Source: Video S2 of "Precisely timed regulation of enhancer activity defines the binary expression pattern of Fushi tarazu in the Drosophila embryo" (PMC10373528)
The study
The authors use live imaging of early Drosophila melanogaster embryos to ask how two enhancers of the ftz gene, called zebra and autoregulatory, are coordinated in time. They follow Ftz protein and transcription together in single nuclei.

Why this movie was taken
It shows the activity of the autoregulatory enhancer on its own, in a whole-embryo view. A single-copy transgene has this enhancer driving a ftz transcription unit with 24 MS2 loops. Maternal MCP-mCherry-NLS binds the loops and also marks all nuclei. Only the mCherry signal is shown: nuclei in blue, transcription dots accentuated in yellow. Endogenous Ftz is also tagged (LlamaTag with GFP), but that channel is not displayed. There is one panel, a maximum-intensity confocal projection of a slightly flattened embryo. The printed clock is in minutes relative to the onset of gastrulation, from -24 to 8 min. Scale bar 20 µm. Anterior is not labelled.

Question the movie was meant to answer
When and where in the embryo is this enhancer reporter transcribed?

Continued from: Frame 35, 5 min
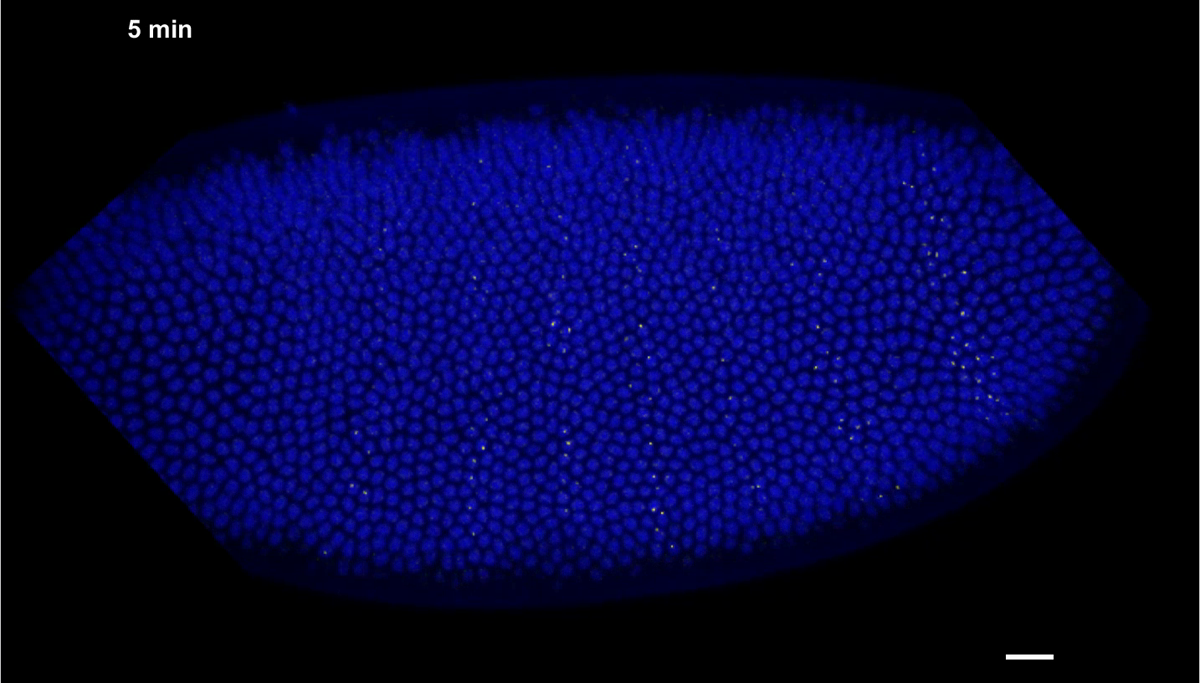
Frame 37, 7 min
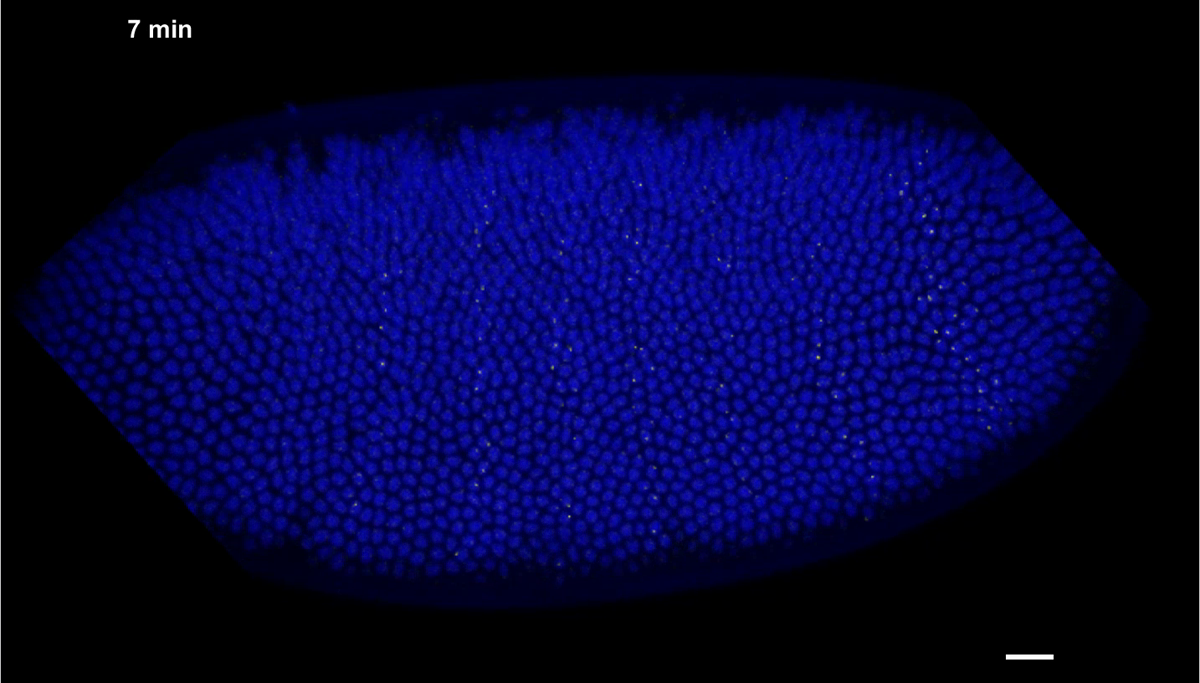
Stripe 1 stays thin but is not silent. A few of its loci are lit again midway across the embryo's width at 6 min, and several remain there at 7 min, although the edge loci seen at 5 min have mostly faded. Its total nevertheless holds at about ten active loci, a third of its number around -1 min, so single loci still fire within a stripe whose overall activity has dropped.

The autoregulatory enhancer keeps all seven stripes in register. Stripe 2 has loci along nearly the full width, including the formerly sparse half. Stripe 7 remains densest, and stripe 1 is now the sparsest; stripe 5 has gained loci across its width. This fits Ftz maintaining a permissive state in most stripes rather than continuous transcription, with stripe 1 probably losing that support, or an added input, first.

The nuclear sheet is sliding faster, about 6 µm/min, away from the crowded long edge, where nuclei look narrow and stretched across the axis. That pattern fits lateral cells moving toward a ventral furrow beyond the opposite edge, with the crowded edge lying dorsally, where cells are known to stretch (PMC4846315). The sheet has small gaps near both long edges just anterior to stripe 1, where the cephalic furrow normally forms, but no fold connects them yet.

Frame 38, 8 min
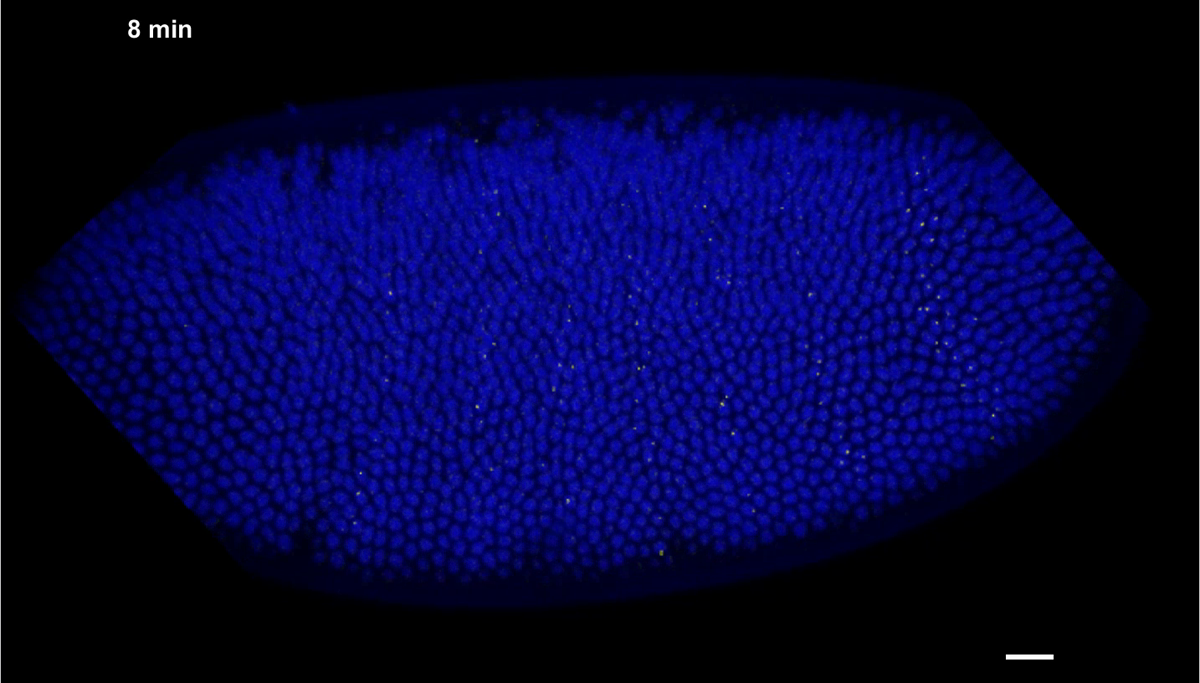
The autoregulatory enhancer is still firing in all seven stripes as the movie ends, while gastrulation deforms the tissue around it. About two thirds of the brighter loci of a minute ago are still lit and others have gone dark, so firing episodes keep turning over within each stripe. Bright loci have fallen by roughly a quarter since 6 min. This could be the start of a wider decline, but fast nuclear movement during imaging and the crowding of nuclei could also hide spots. Stripe 5 keeps several loci, a few of them bright, stripe 7 remains the densest and stripe 1 the thinnest.

The sheet of nuclei now slides at about 9 µm/min away from the crowded long edge, as one cohort across the trunk. Along that edge, nuclei look more stretched across the axis, and the margin is more broken, with some nuclei separated by dark gaps. The trunk cells are probably being drawn toward a ventral furrow out of view beyond the opposite edge, while the crowded, stretched side is probably dorsal. The gaps anterior to stripe 1 persist without joining, so a cephalic furrow remains only likely.

Overall, this reporter turned on late, stripe by stripe, and stayed active into gastrulation. That fits a Ftz-dependent maintenance element, but without the Ftz channel or a Ftz-depleted comparison, this movie cannot show whether Ftz level or a separate timing factor set its onset.

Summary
The autoregulatory enhancer is thought to bind Ftz and its cofactor Ftz-F1, so that Ftz can sustain its own expression. Here it drives a reporter whose nascent RNA gathers MCP-mCherry into one spot per active nucleus. At -24 min the blastoderm nuclei showed no patterned spots. From about -22 min a handful of single loci favoured one narrow band, probably stripe 2, which was clear by -13 min. Stripe 1 followed, with a few loci at -16 min and a line by -12 min, then stripe 3 by -8 min and stripe 7 between -7 and -3 min. Stripe 4 formed from about -5 min, and stripes 6 and 5 filled the remaining positions by about 1 min. The stripes widened around the embryo as more nuclei joined. Most nuclei within them were dark at any moment, and about three quarters of bright loci stayed lit from one frame to the next. All seven stripes were still firing at 8 min, but stripe 1 had dropped to about a third of its activity around -1 min. Meanwhile the sheet of nuclei slid away from one crowded long edge, probably toward an unseen ventral furrow. The enhancer thus acts late and probably maintains a pattern set up earlier by other inputs, although Ftz itself was not displayed.

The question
The reporter is transcribed mainly in the last quarter hour before gastrulation and during its first 8 min, in narrow stripes at the expected ftz positions. The movie answers this clearly for overall timing and stripe layout: -24 min is unpatterned, -13 min shows one stripe, -8 min three, and 1 min what look like all seven, persisting at 8 min. It answers only partly for exact onset: the first sparse loci along stripe 2, from about -22 min, resemble MCP background one by one, and the paper's close-up of the same reporter in another embryo (Video S3) already shows a few loci in its earliest stripe at -29 min. Stripe numbers assume anterior lies opposite the stripe 7 end. The movie does not show what sets the timing, or when activity ends.

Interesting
1. The stripes fill in the apparent order 2, 1, 3, 7, then 4, 6, 5, and this does not simply follow Ftz. In fixed wild-type embryos ftz stripes appear as 1 and 5, then 2 and 3, then 6/7, and 4 last (PMC8527495), and in the paper's Ftz movie (Video S1, another embryo) stripe 5 protein is clear well before stripes 3 and 4. Yet here stripe 5 has only a few edge loci until about gastrulation. An added input or repressor may therefore set when each stripe can read its Ftz. I am fairly confident of the early-late split, less of the exact order. Test: measure Ftz level at reporter onset, nucleus by nucleus, in several embryos.

2. The first three stripes fill one half of the embryo's width sooner, the half toward which the nuclei later slide. Since lateral cells move toward the ventral furrow (PMC4846315), that half is probably the more ventral, so more ventral nuclei may become permissive first. Confidence is low to moderate, since embryo roll and flattening could contribute. Test: image embryos mounted in known orientations, and dorsalized or ventralized mutants.

3. Stripe 1 turns on early and is the first to decline, while stripe 7 stays dense. Its nuclei remain in view, and the other embryo (Video S3) also loses stripe 1 loci after gastrulation begins, so the decline is probably real. Only a minority of nuclei in most stripes are lit at once, but a lit locus often stays on for minutes, so Ftz may raise the chance of entering long firing episodes rather than enforce continuous transcription. Weak spots below detection could exaggerate both effects. Test: track single loci at higher magnification and faster intervals, while varying Ftz dose.

